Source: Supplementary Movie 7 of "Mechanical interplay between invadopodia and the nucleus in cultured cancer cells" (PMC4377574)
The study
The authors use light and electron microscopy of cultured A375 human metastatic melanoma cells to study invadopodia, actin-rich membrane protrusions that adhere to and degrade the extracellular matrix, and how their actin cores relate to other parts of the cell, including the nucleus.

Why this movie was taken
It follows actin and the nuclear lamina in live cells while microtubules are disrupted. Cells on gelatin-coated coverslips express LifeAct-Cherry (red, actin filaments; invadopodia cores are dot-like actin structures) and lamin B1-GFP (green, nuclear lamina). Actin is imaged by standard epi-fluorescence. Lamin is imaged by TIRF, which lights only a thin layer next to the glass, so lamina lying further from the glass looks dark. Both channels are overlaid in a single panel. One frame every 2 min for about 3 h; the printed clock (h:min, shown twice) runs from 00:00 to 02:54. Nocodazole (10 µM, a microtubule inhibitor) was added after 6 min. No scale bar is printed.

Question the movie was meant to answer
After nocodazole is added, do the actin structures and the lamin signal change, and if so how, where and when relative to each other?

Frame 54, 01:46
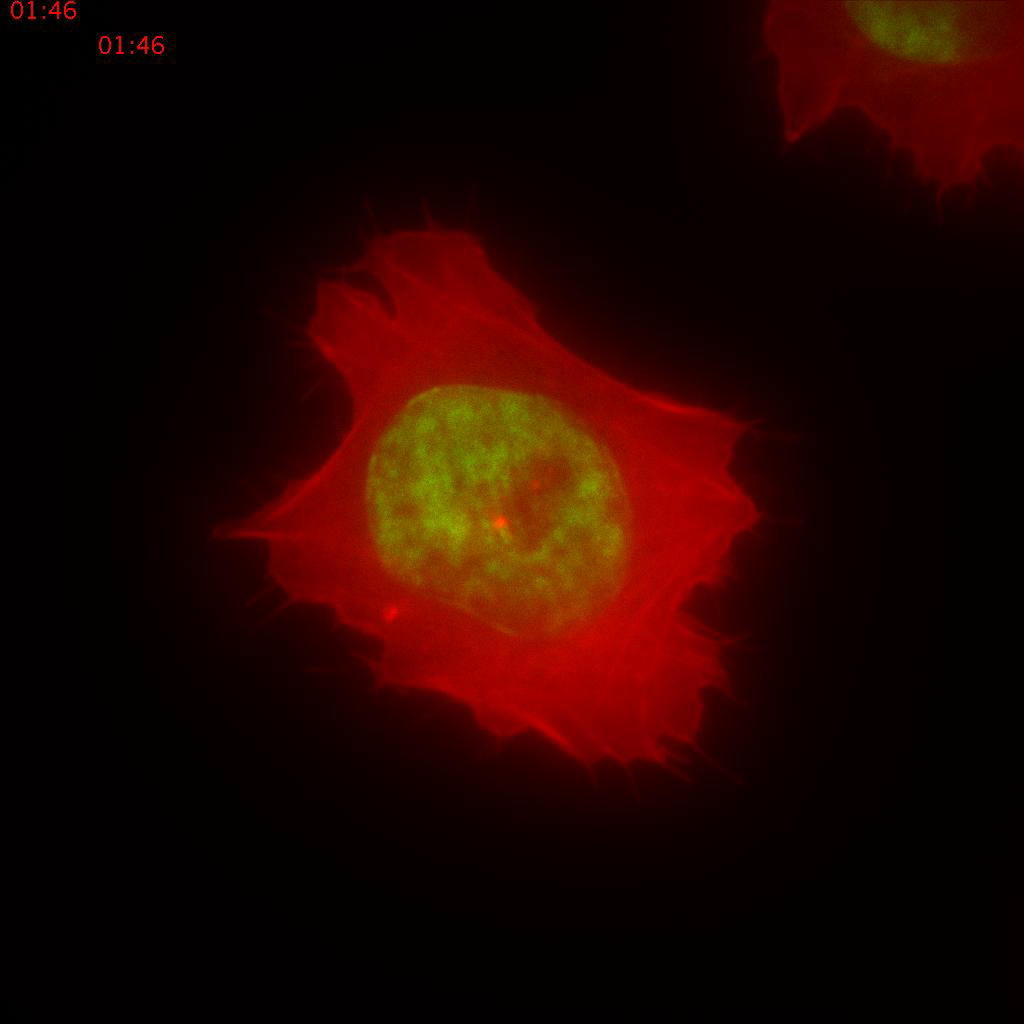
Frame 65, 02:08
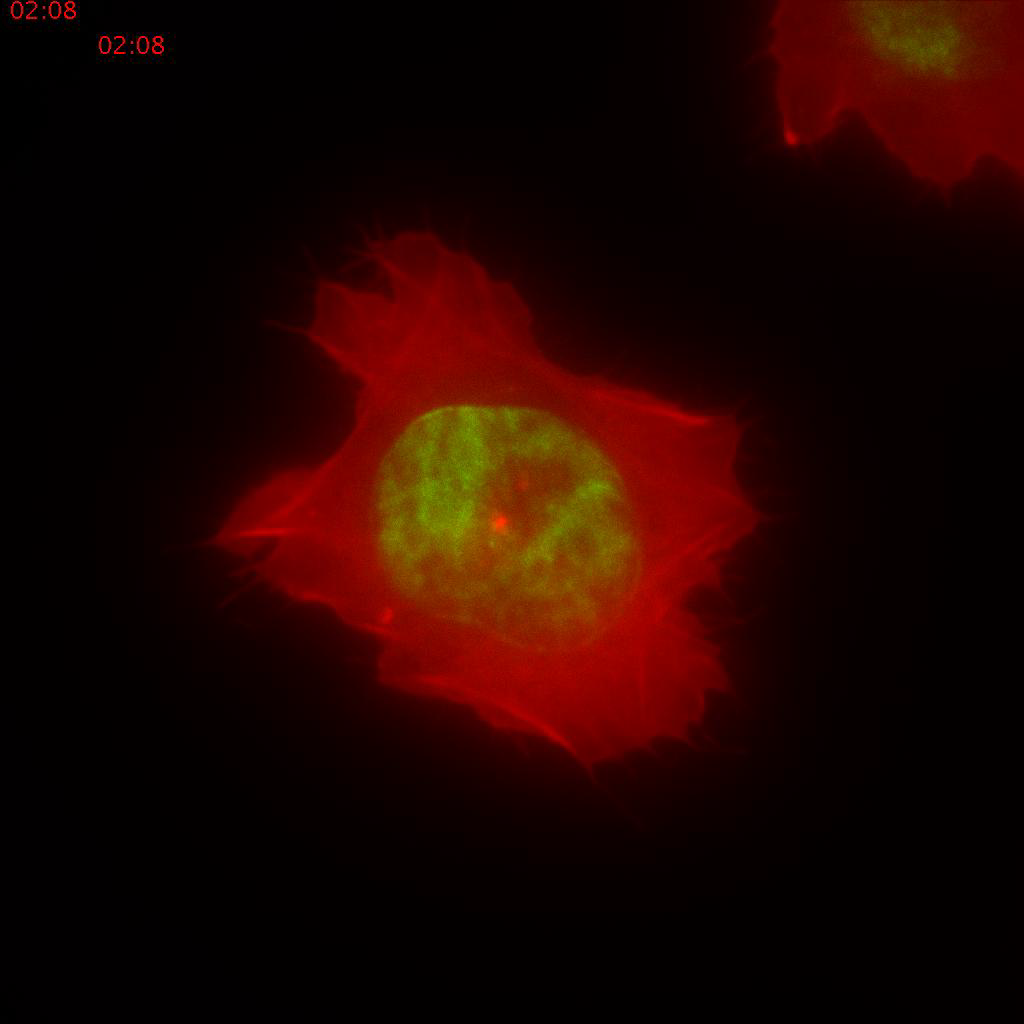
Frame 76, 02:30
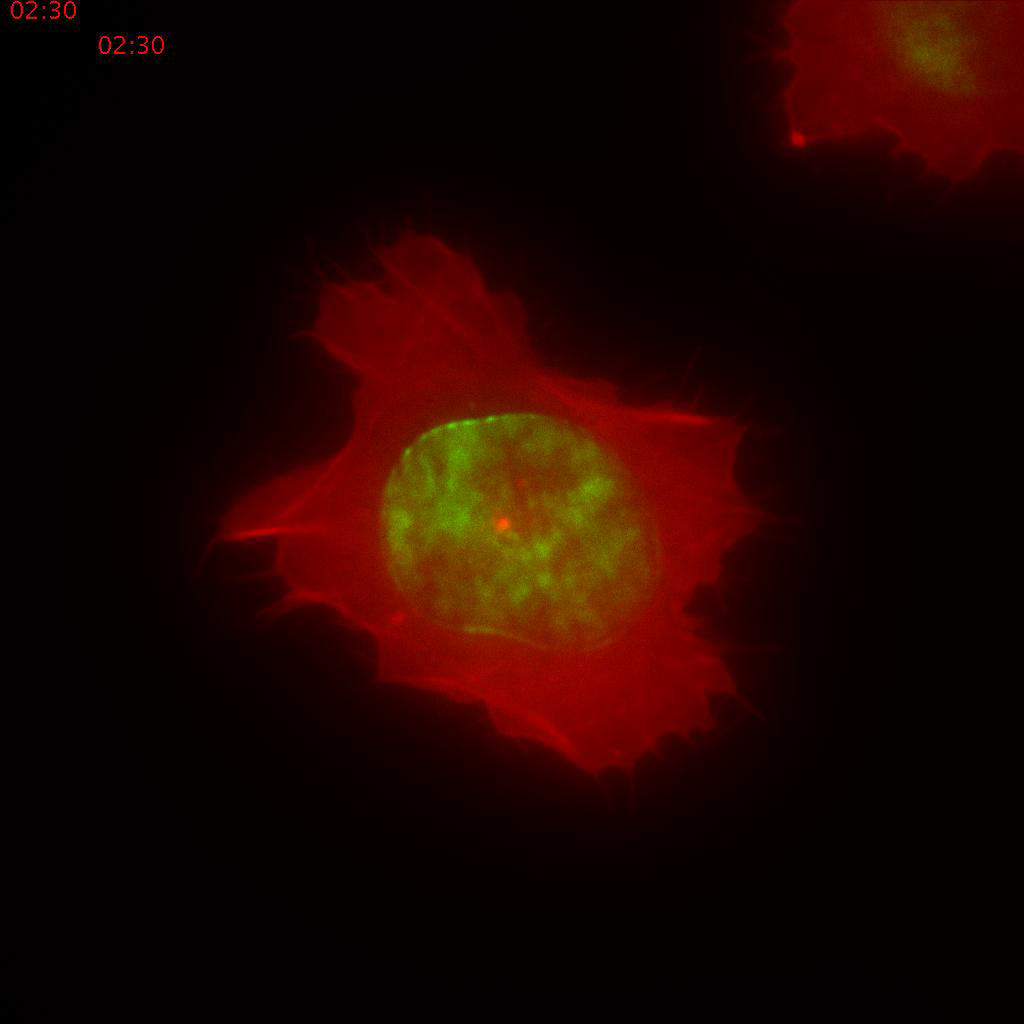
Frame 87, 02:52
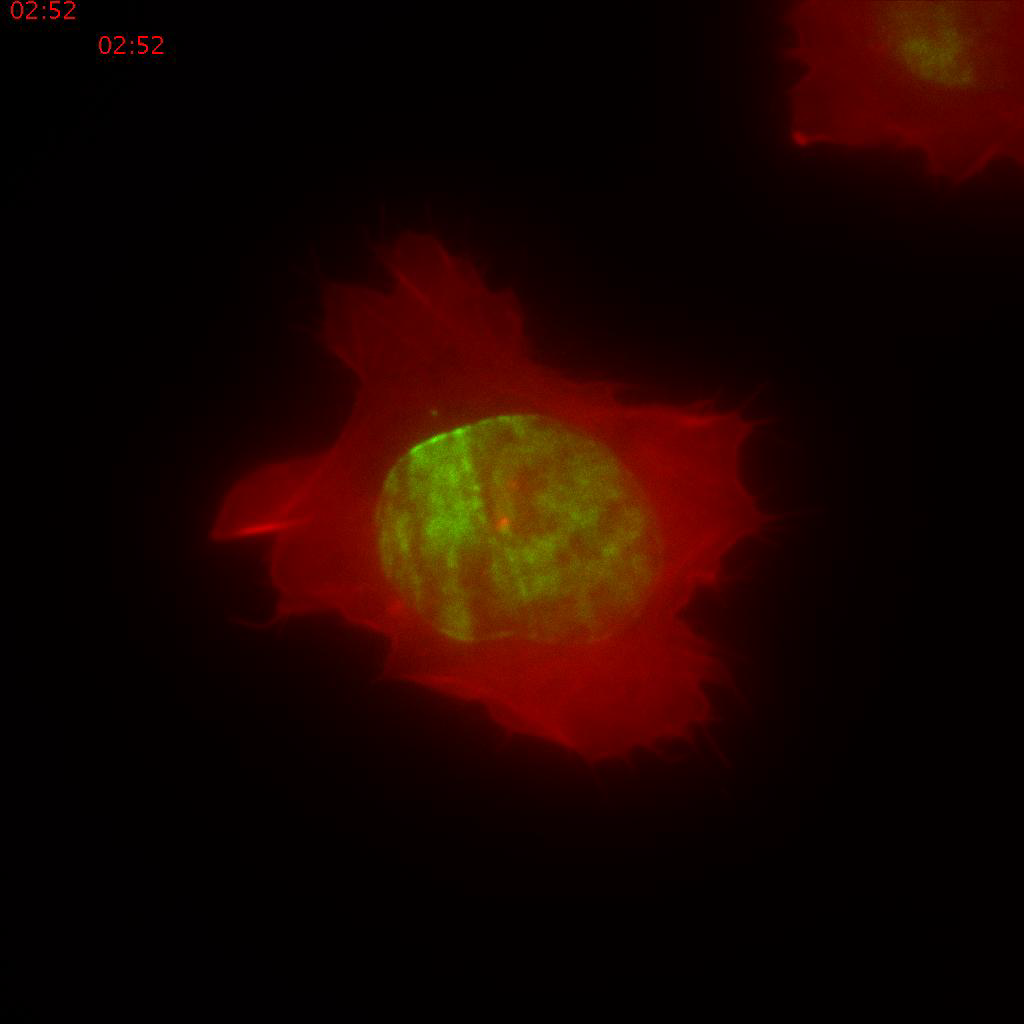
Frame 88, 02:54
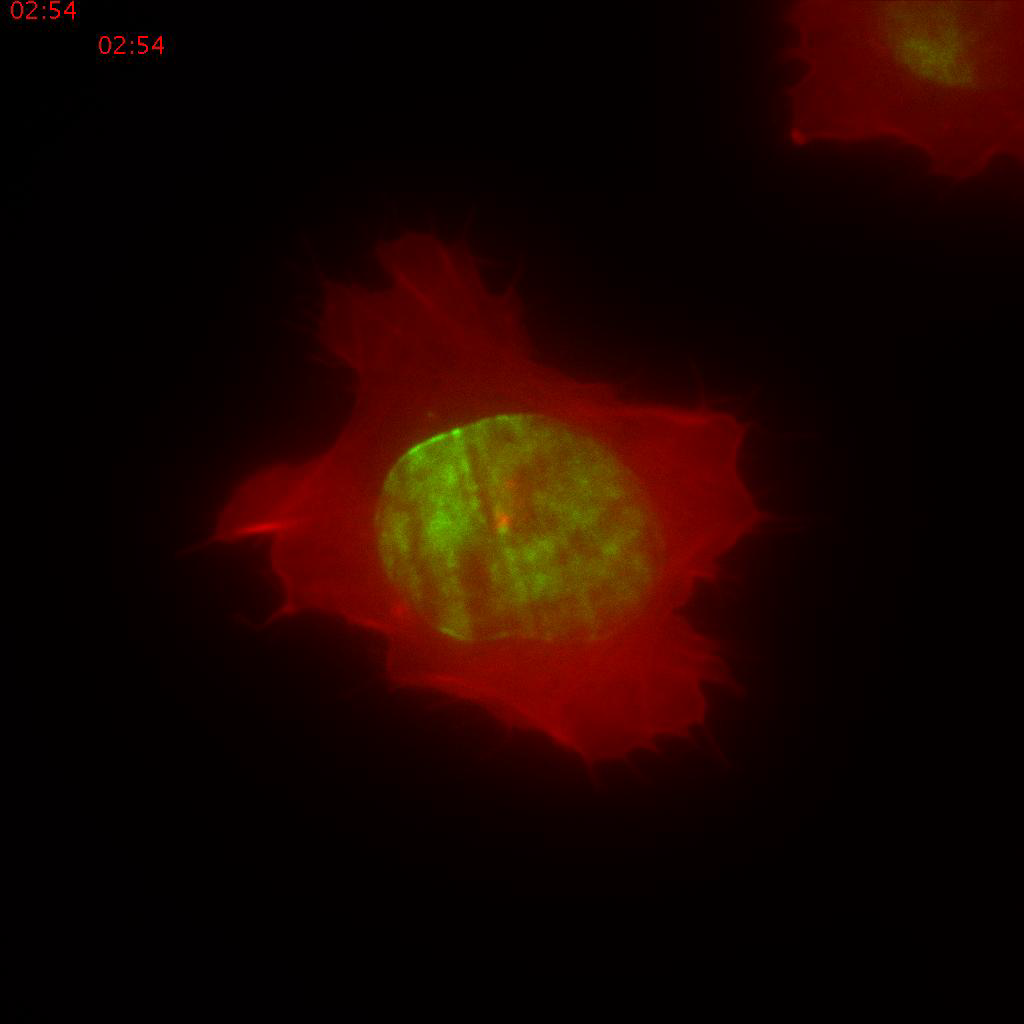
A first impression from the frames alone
A lamina fold appears at the nuclear margins first, then joins across the nucleus. Seen: lamin B1 brightens as beads on the upper margin (one bead at 02:02, several by 02:30 to 02:38). A separate bright bead appears on the lower margin at about 02:30 to 02:38. At 02:44 to 02:48 a wedge plus a narrow strip connects the two margins. This order suggests a crease anchored at the nuclear edge that spreads inward, rather than the whole lamina settling evenly. Established: a slack nuclear envelope can wrinkle and fold. Inference: the beads are fold ends brought close to the glass. The notes describe the stripes and beads but not this order or the lower bead as the opposite end of the same fold. Bleaching or defocus would not easily give beads first and a connecting strip later.

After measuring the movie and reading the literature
"Lamina fold" stripes are probably laser-light streaks
The bright beads and stripes that look like a fold forming in the nuclear skin late in this movie mostly lie along two camera directions that recur in the one other comparable cell, so they are more likely streaks in the laser light than a fold.

The two tests that would prove an optical cause, an empty-field illumination image and a turned laser azimuth, cannot be run on these files. The verdict of artefact is therefore an inference, about 80% likely.

After nocodazole this melanoma cell's nucleus flattens onto the glass. The first reader proposed that the slack lower lamina later creases from its margins inward. The beads and stripes are there, but the order holds at only 1 of 2 bead sites. The lower bead leads its strip by roughly seven frames. At the upper site the bead brightens somewhat earlier, then bead and strip jump together at frame 62, and the strip is gone by frame 65. Margin and interior brightness show no clear interior delay; frames 69-78 are inconclusive.

The main evidence is direction. In 2 of 2 live lamin B1-TIRF cells the stripes share two camera directions: +13 and -5 degrees from vertical late in Movie 7, and -6 and +13 averaged over Movie 8. Mirror, rotation and noise controls behave. Searching all angles, the strongest direction falls in these windows in 16 of 32 late Movie 7 frames and 118 of 175 Movie 8 frames, against 12% for a flat spread; the windows were chosen after the peaks were seen. In Movie 8 a bright lamin dash turned about 28 degrees while the block-averaged stripe peaks stayed, although the dash might bend by itself. A 9-10 degree alignment precedes the drug in Movie 7, but could be the indentation's own shape.

Several results go the other way. Only 2 of 48 Movie 7 frames in 9-56 are dominated by these directions, so they strengthen late, as a fold would. Frames 61-70 peak at -58, the late right half at -57, and Movie 8 frames 141-160 at -27; Movie 8 frames 1-4 lack the peaks. Two directions are unexplained. Drift varies with depth. Movie 7's nucleus turns only 6 degrees, too little to decide alone. Movie 8 has near-vertical stress fibres, so a cellular cause for shared directions is not excluded, although Movie 7 shows none along its stripes.

Stationary-beam TIRF is known to give such streaks when organelles differ in refractive index (PMC4550233). The source paper's figures show uncommented stripes in this cell, the SU6656 cell and the washout cell. For these two movies, stripe brightness should not be read as lamina height without a z-stack or rotated illumination. If the fold were real, its rim-first order in one cell would be what is new beyond the wrinkles in PMC13650492.

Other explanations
1. Real rim-anchored crease or wrinkle, about 12%. For: 1 of 2 sites leads its strip; upper bead leads partly; the stripes are strongest late in Movie 7 and rarely dominant in frames 9-56, as a developing fold would be. Against: the two directions recur in Movie 8; the upper strip comes and goes within frames 62-65. A z-stack would decide and is not available.
2. Grooves from stress fibres or actin-cap cables, about 6%. For: straight parallel lines; Movie 8 has near-vertical fibres, so the shared directions might in part be cellular. Against: no fibre seen along the stripes in Movie 7 red, though epi red could miss thin cables. Fibre and stripe directions in Movie 8 were not measured against each other.
3. Settling, bleaching, focus or compression, about 2%. Against: nuclear area and sharpness change gradually in frames 57-88; mirror control excludes grid or estimator bias.

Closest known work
PMC4550233 (opened, passages), nearest to the explanation: in stationary-spot TIRF, organelles of different refractive index cause streaks and shadows emanating from the laser side. Same: directional streaks in live-cell TIRF. Differs: no lamin or nocodazole. Nothing new is left except that this lamin movie is a probable instance.
PMC13650492 (opened, passages), nearest to the fold reading: actin disruption wrinkled epithelial nuclei, 2 uM nocodazole for 30 min did not; live lamin B1 wrinkles were reversible. Differs: confocal, cells, dose, time; its wrinkle index excludes the rim. Left as new if the fold were real: rim-first order, in one cell.
PMC12376529, PMC5730574: search results only, not opened.
PMC4377574: source paper, flattening only.

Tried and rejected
First angle spectrum of Movie 8 was dominated by -90 degrees, likely scan-line noise; remade with centring, median filter and mirror/rotation/noise controls. A tracking script returned no output, rerun. Rotation grid refined from 3 to 1.5 degrees. First margin kymograph contaminated by an outside punctum, remade. Neighbour nucleus too faint and cropped. My earlier claim that the strong right-half signal in frames 1-8 shows streaks is withdrawn: that box includes the nuclear edge and the peak is broad. My earlier claim that camera-fixed angles follow from Movie 7 alone is withdrawn: 6 degrees of rotation is too little. The dash orientation is unreliable in frames where it is short (elongation below 2). A rigidly moving single streak was rejected.

